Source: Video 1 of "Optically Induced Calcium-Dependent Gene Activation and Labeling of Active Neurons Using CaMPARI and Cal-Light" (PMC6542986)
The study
A protocol paper on using two light- and calcium-dependent tools, CaMPARI and Cal-Light, to mark active neurons in dissociated culture, acute brain slices and living mice.

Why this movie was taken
It is the low-magnification (10x objective) test of CaMPARI in dissociated cortico-hippocampal neurons from newborn Wistar rats, infected with AAV-Syn-CaMPARI2. In the protocol, cultures receive gabazine (blocks GABA-A inhibition), some also carbachol, to promote activity; which drugs were used here is not stated. CaMPARI is a green protein designed to change irreversibly to a red form when violet light and high calcium coincide; both forms also dim reversibly while calcium is high. Wide-field epifluorescence, single panel, green and red channels merged (overlap looks yellow). There are 60 frames, each taken before a 5 s pulse of 395 nm light (about 5 min of light in total); the exact frame interval is not given. No scale bar or clock is mentioned.

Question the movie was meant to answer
Do the green and red signals of individual neurons change over repeated violet pulses, in which cells, and are there brief changes in brightness?

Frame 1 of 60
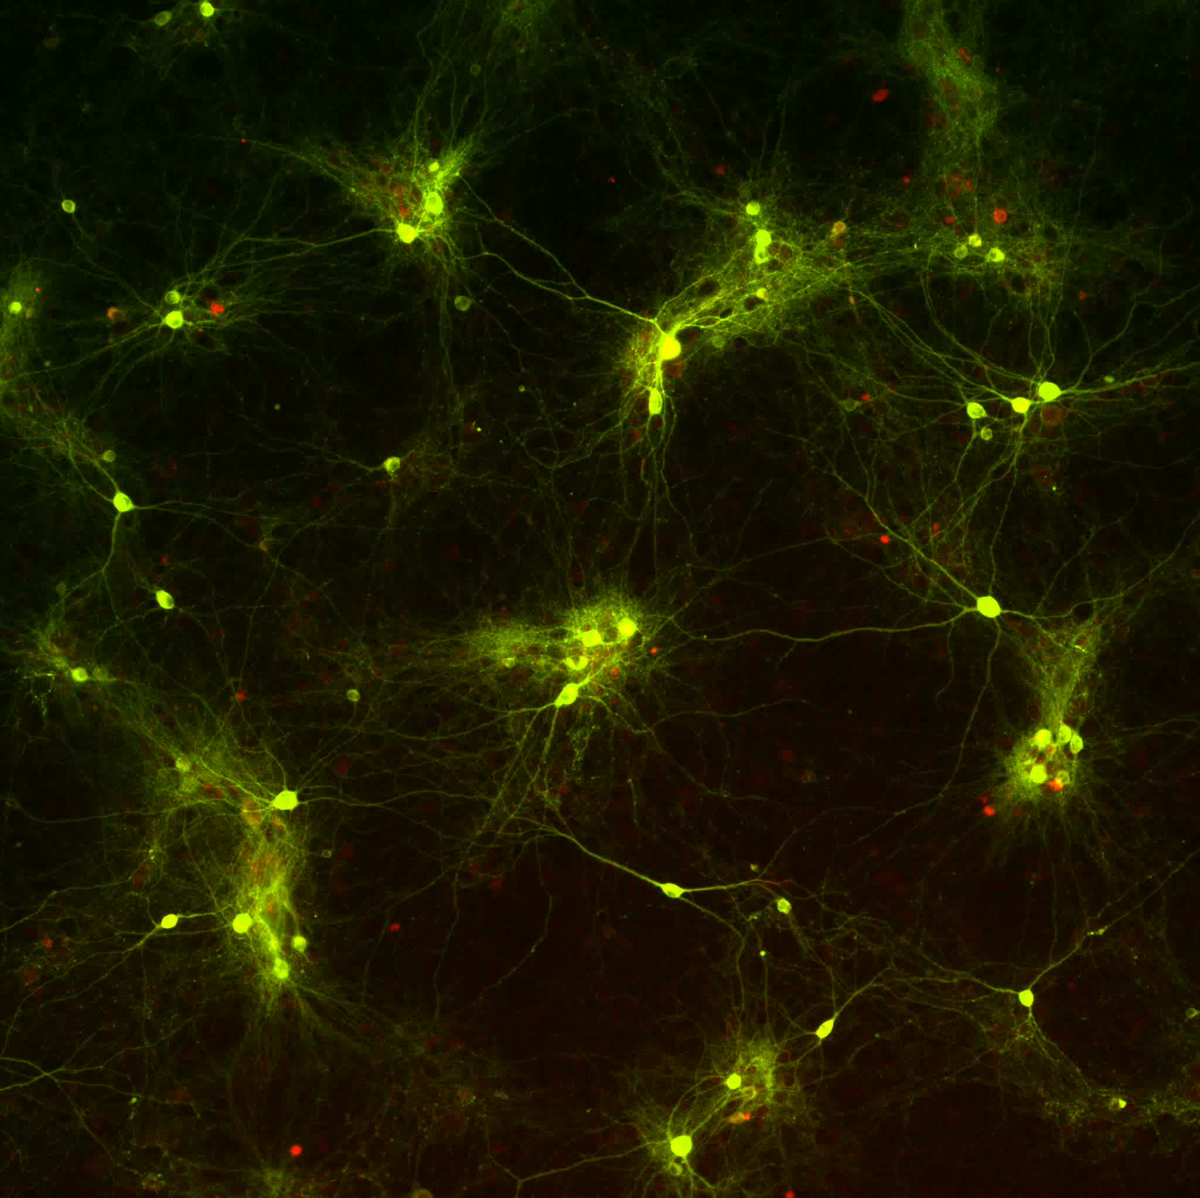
These are rat cortical and hippocampal neurons that have rebuilt a network in culture, with somata gathered in clumps and long neurites bridging the gaps between them. The synapsin promoter restricts CaMPARI2 to neurons, and the sensor fills somata, dendrites and fine processes. Several cell bodies appear as rings around a dim centre, as expected for a protein kept out of the nucleus. Dark, cell-sized gaps within the clumps are probably uninfected neurons or glia.

In such networks, spikes and synaptic input open calcium channels, and recurrent excitation can synchronise many cells, especially when gabazine removes inhibition. Calcium binding dims CaMPARI reversibly, while calcium plus violet light cleaves its backbone near the chromophore and permanently converts it. Repeated pulses will therefore test which neurons are active, with conversion accumulating as a record and brief dimming reporting calcium at that moment.

No pulse has yet been given, so this is the baseline, when the unconverted form should dominate. The neurons nevertheless already show clear signal in the converted-form channel; spectral bleed-through, display gain or slight prior conversion could supply it, so only changes from this starting balance will be informative. Compact bodies bright almost only in that channel, without visible neurites, are probably autofluorescent dead cells rather than active neurons. One frame cannot show who is firing.

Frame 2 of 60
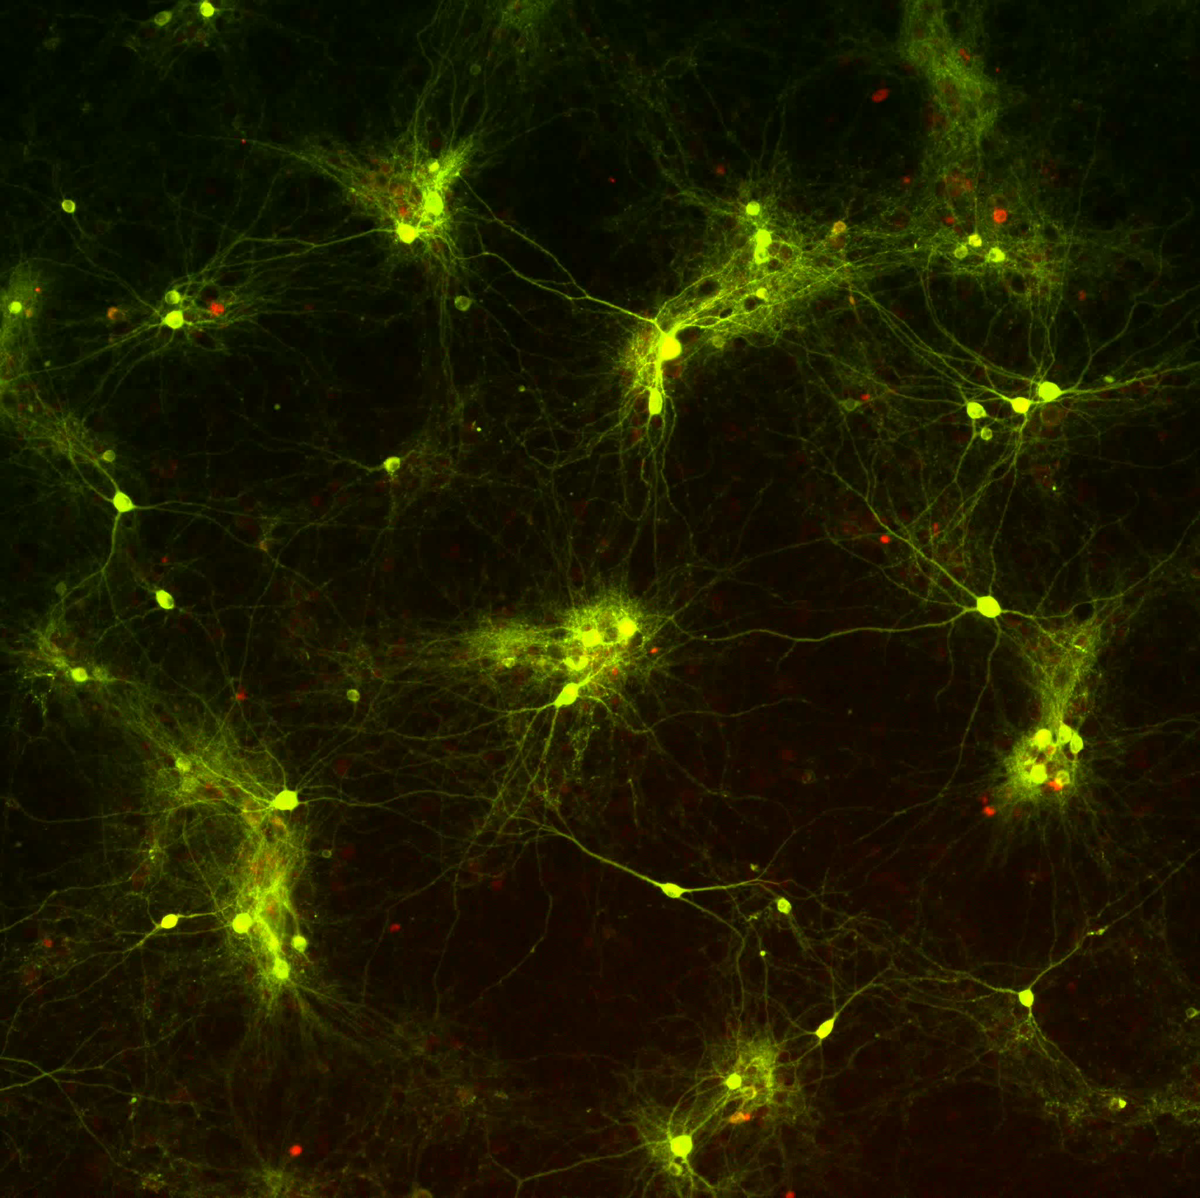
The first violet pulse makes almost the whole neuronal population brighter. CaMPARI2 fluorescence rises by roughly an eighth in both channels, in neurites across the network, while compact autofluorescent bodies hardly change, so lamp drift is an unlikely cause. The balance of unconverted and converted signal stays almost the same, so this is not conversion. The most likely cause is violet light returning sensor molecules from a reversible dark state to the fluorescent one: several green-to-red proteins of this family photoswitch as well as photoconvert (PMC10748491). A network-wide fall in calcium could also brighten the sensor, but would hardly act so evenly on every cell, and a small focus change may contribute.

The lack of visible conversion suggests that few neurons held high calcium during this pulse. In other cultured hippocampal neurons driven to fire, CaMPARI2 converts within seconds of violet light, and far more slowly at rest (PMC6202339), though light strength differs here. The brightest somata look close to saturated and could hide a small change. The neurons do not dim together, so this frame catches no network-wide calcium rise; a burst between images could have been missed.

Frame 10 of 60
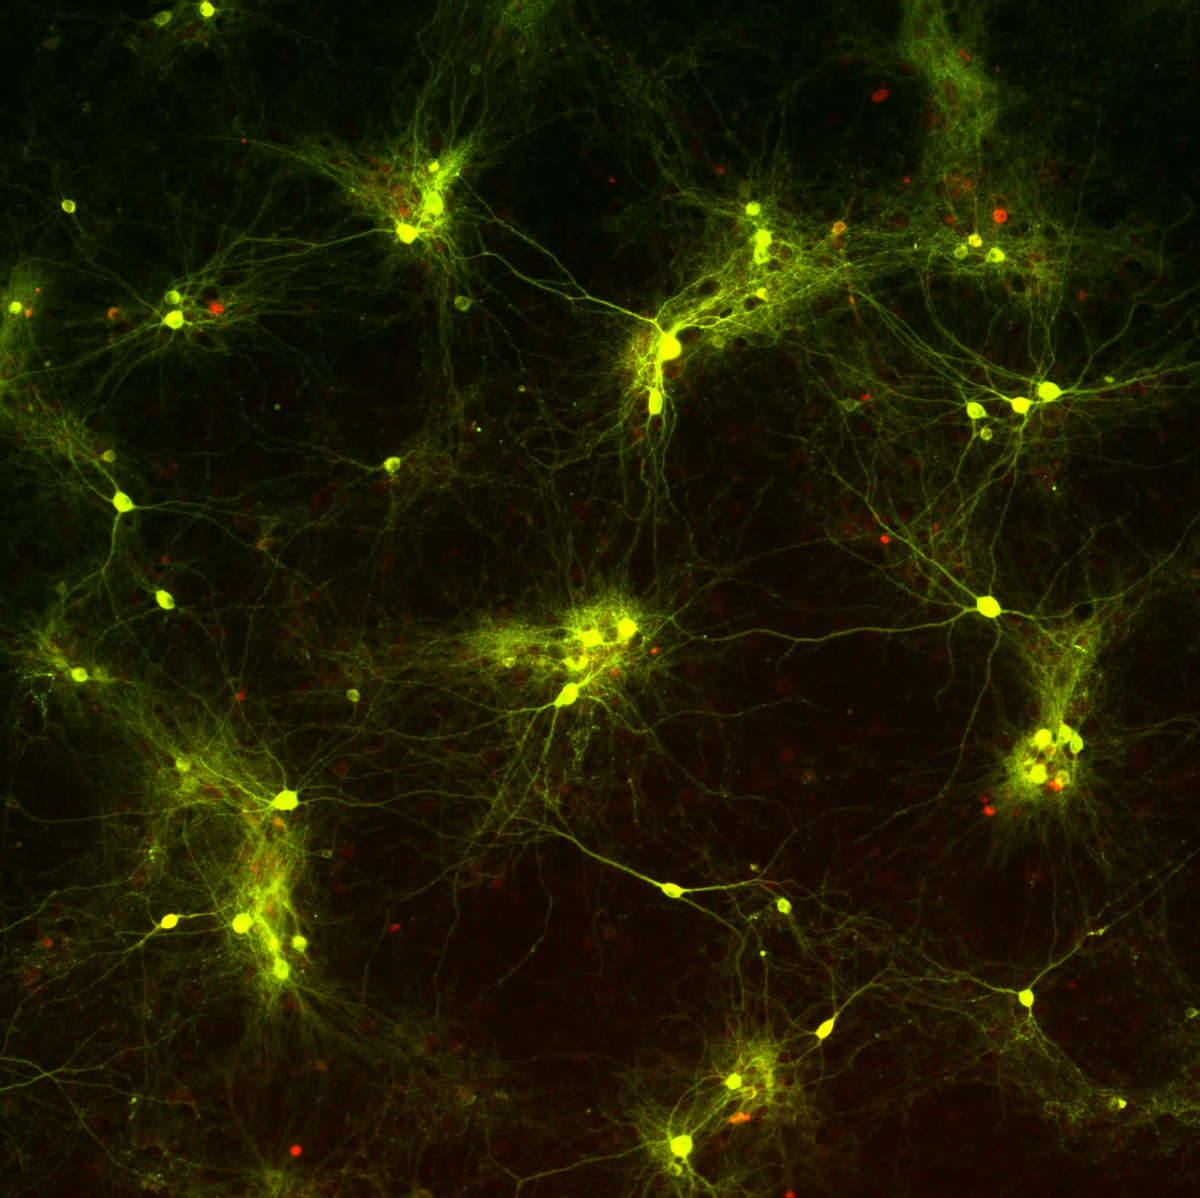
The neurons are starting to build up converted CaMPARI2, but only slightly. After nine pulses, about 45 s of violet light in total, neurites outside the saturated somata have gained about 5% in converted-form signal since the first pulse, with no abrupt step. Gradual drift is what small, irreversible additions would produce: each pulse cleaves a few molecules, and the product stays.

The unconverted signal has not fallen measurably, so bleaching of that form cannot explain the shift, and autofluorescent bodies stay constant, so lamp drift cannot either. The shift is spread too evenly to single out active cells. Slow conversion at resting calcium is the simplest cause, since CaMPARI2 still converts at a low rate without calcium (PMC6202339); weak activity shared by many cells could add to it.

The neurons show no shared dimming in any of these images, so a sustained, network-wide calcium rise at the imaging moments is unlikely; bursts falling between images remain possible. The neurites keep their shape and connections without beading, giving no sign of acute light damage so far.

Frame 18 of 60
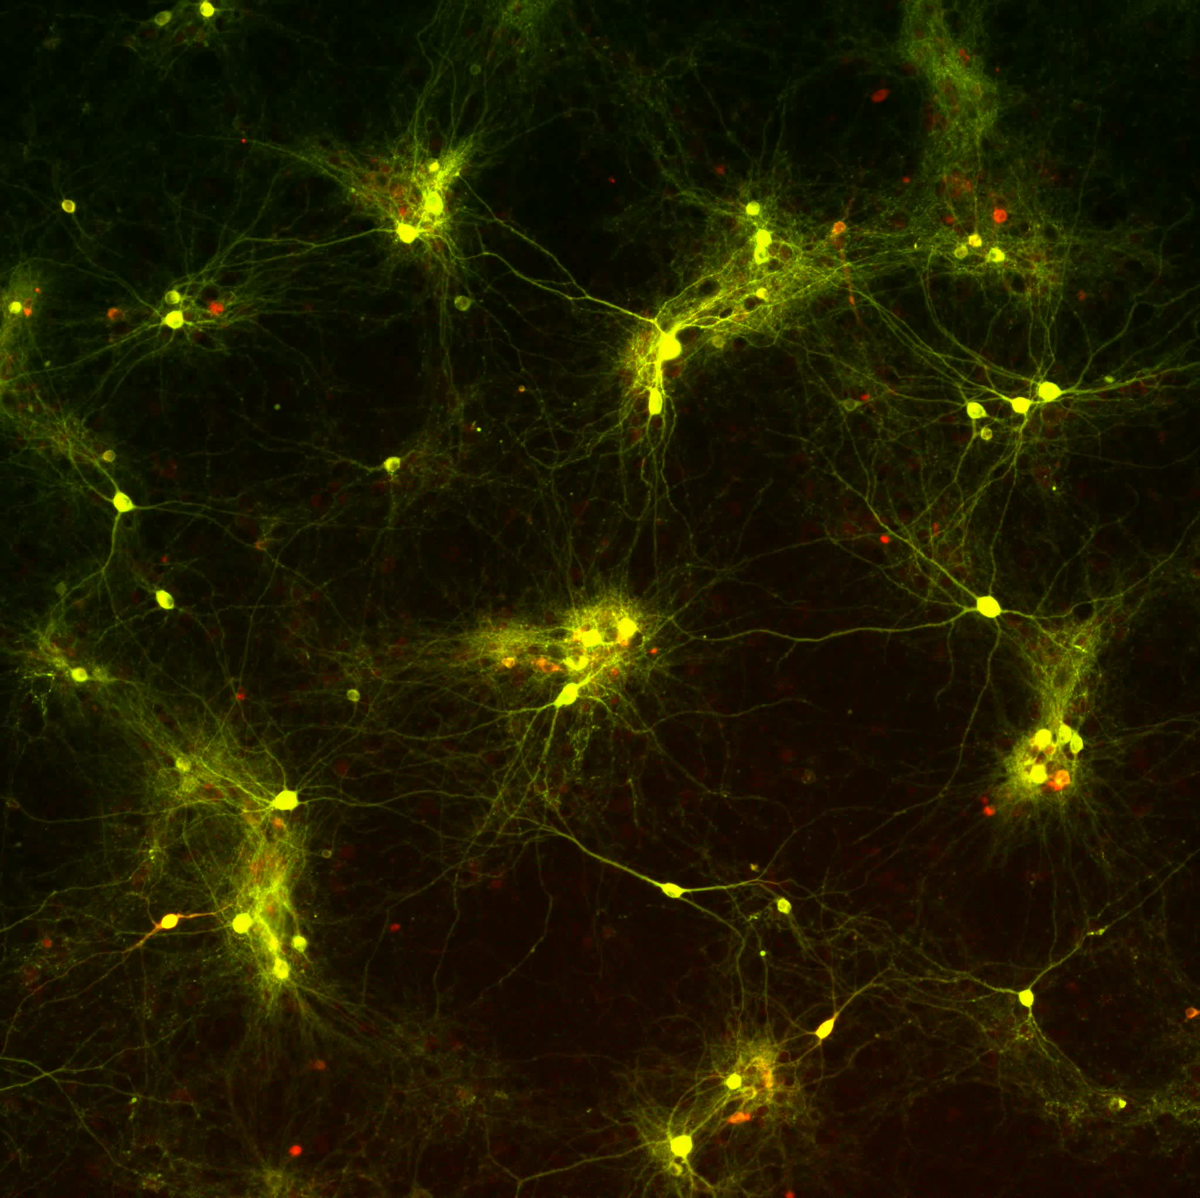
A subset of neurons in separate clumps goes through its first shared calcium episode and then converts its CaMPARI2. At frame 14 the spindle-shaped neuron beside the lowest clump dims to a ring and much of that clump fades. In the same image the solitary lower-left neuron loses most of its dendritic signal, somata in the central and right-hand clumps and a small cell at the right margin almost vanish, and an upper-left soma weakens slightly. Their neighbours stay steady, so focus or the lamp is not the cause. The fall in both forms and the rapid return point to calcium, and its spread across clumps suggests a synaptically linked group.

Recovery differs between cells. The spindle-shaped neuron and lowest clump are nearly back by frame 15, whereas the right-hand soma and one central soma take until about frame 17. CaMPARI2 itself releases calcium within about a second (PMC6202339), so slow recovery probably means that calcium stays high or rises again.

Converted signal then steps up in the cells that dimmed: the marginal cell's nearly doubles by frame 16, and the lower-left dendrites and the central and right-hand somata shift clearly by the current frame. This is what calcium overlapping violet light should leave. Light-induced overload in single cells is less likely, given the shared timing and intact processes.

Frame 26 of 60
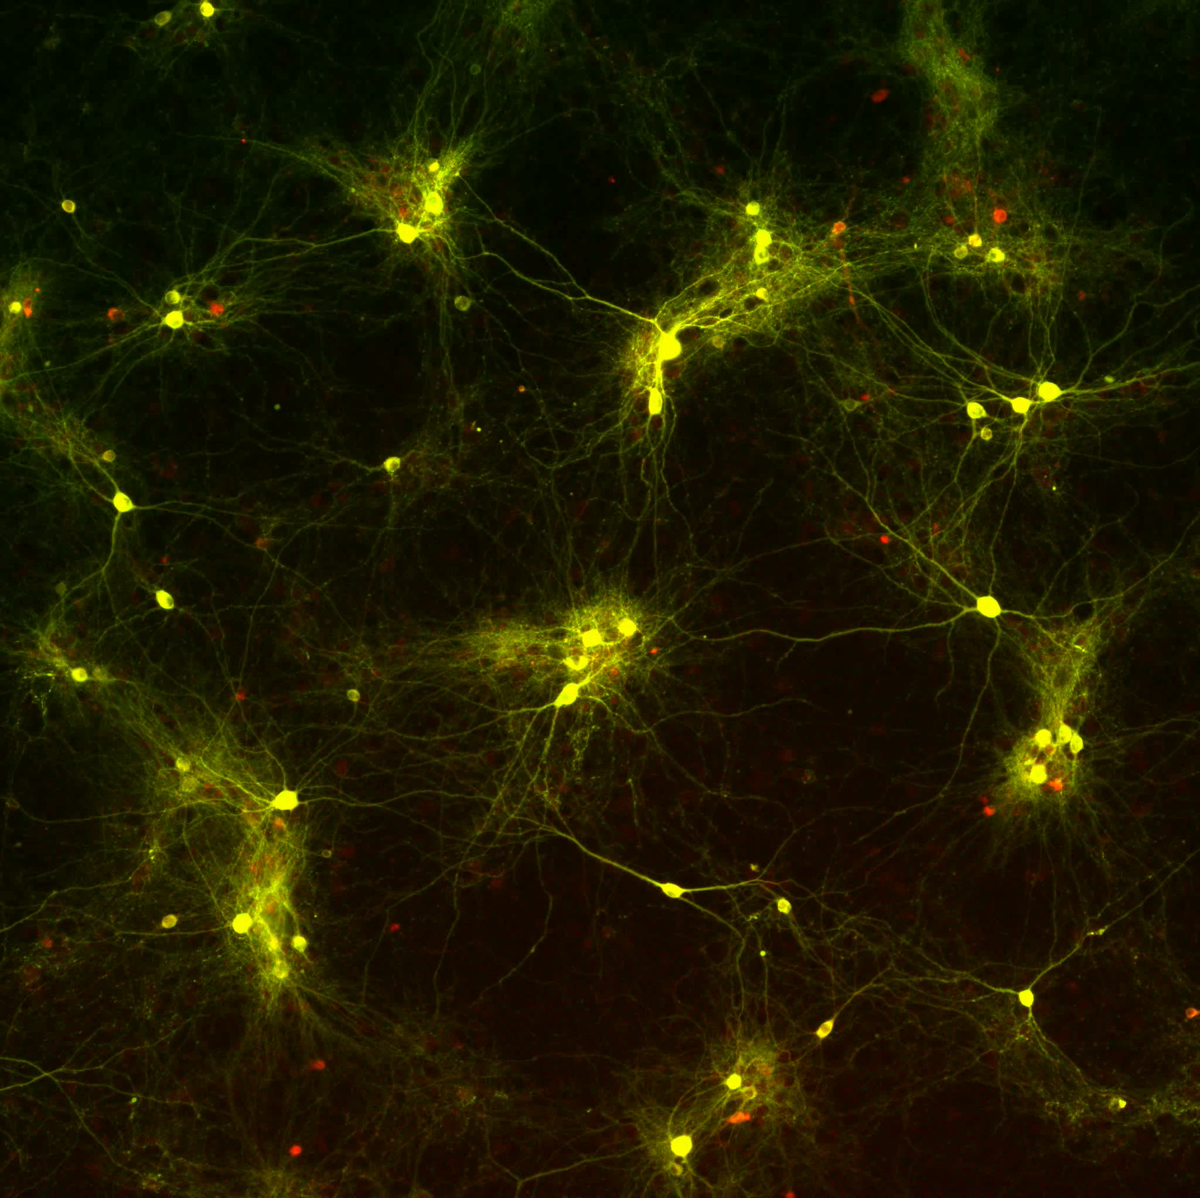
The neurons that dimmed and converted after frame 14 now share a second calcium rise. For most of this interval they held their converted signal, which deepened slightly in the lowest clump, as expected of an irreversible product. At the current frame they dim abruptly and together: the spindle-shaped cell and part of the lowest clump, the solitary lower-left neuron, whose dendrites almost vanish, and converted somata in the central and right-hand clumps. One soma in the lower-left clump, which also faded at frame 14, joins them again.

Neighbouring neurons stay bright and sharp, ruling out focus or lamp changes. The converted form cannot revert, so its fall probably reflects calcium-induced dimming of both forms. Much the same cells taking part twice strengthens the idea of a co-active subset, perhaps synaptically linked across clumps. The small marginal cell, which dimmed with them before, keeps its signal this time, so membership is not fixed. Membrane rupture could also empty a cell, but these neurons recovered after frame 14, and simultaneous loss in separated neurons makes it less likely still. Compact bodies that never dim fit autofluorescent debris.

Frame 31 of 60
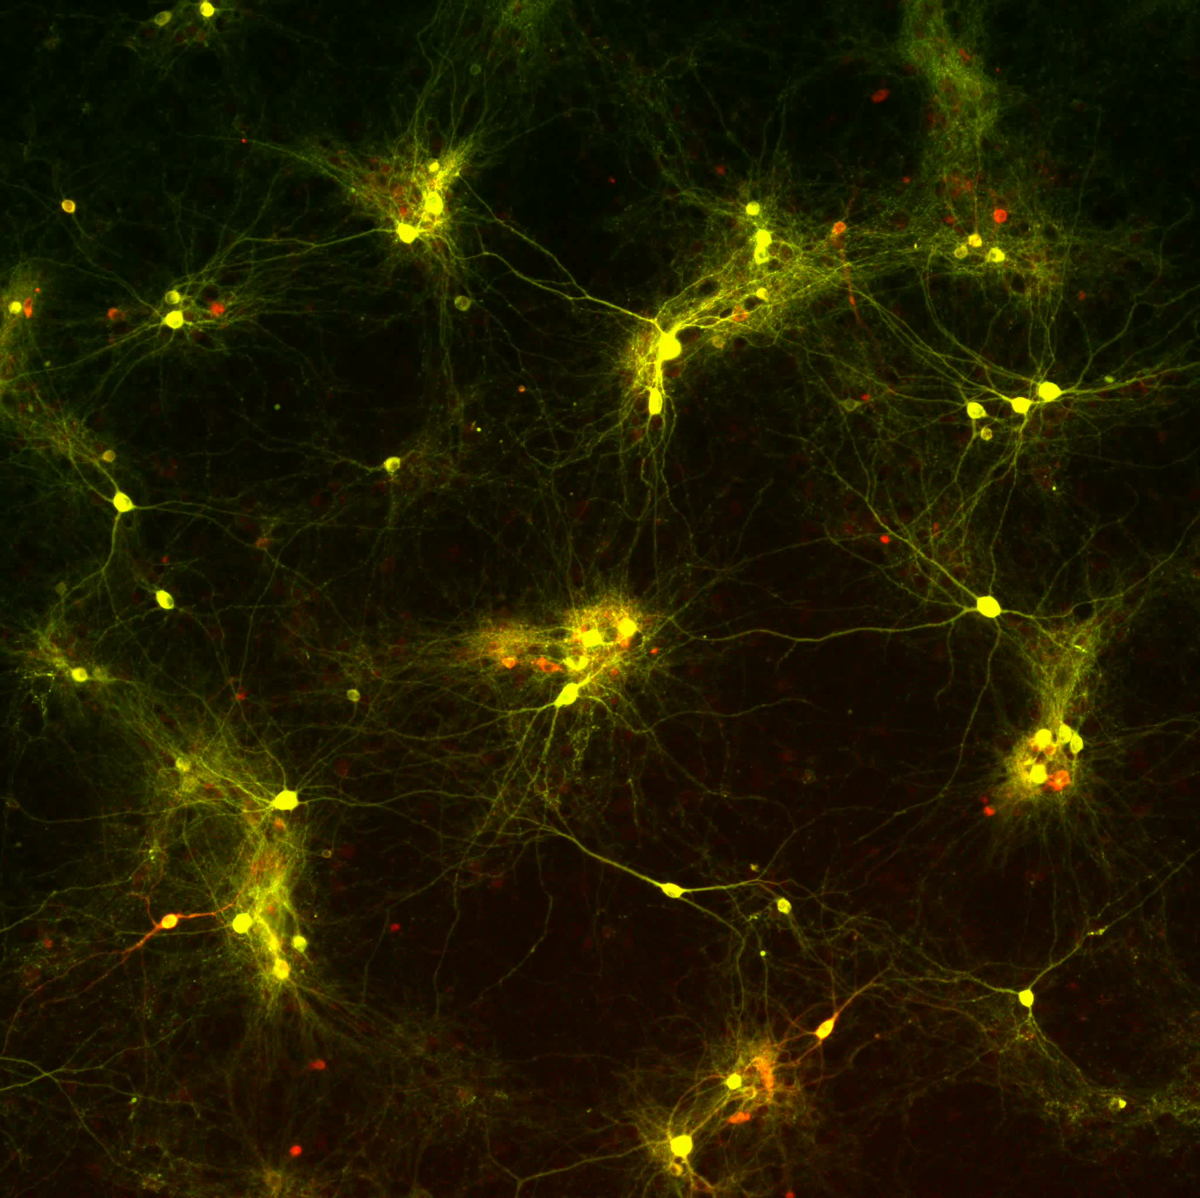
The co-active neurons clear their calcium and then fire again, confirming that they had not ruptured. The spindle-shaped cell, its partners in the lowest clump and the lower-left neuron are nearly restored over frames 27 and 28, with one central soma and the right-hand soma slower. They dim together again at frame 29, then mostly return by the current frame. The lower-left clump soma that faded at frame 26 also regains its brightness.

Each recovery leaves more converted CaMPARI2 than before, so the lower-left neuron's dendrites and the lowest clump now stand out clearly, and the unconverted signal of the lower-left soma has begun to fall. Conversion therefore grows in steps tied to calcium episodes. Two group dimmings three frames apart suggest recurrent bursting in a linked subset, probably sustained by mutual excitation, though light-triggered firing remains possible.

The small cell at the right margin sat out both group episodes but now dims almost to background alone, so it has a calcium rise of its own. It is an expressing cell, probably a neuron, rather than debris. The isolated upper-left soma shifts further toward the converted form and weakens slightly with the group. Most other neurons only drift slowly in balance.

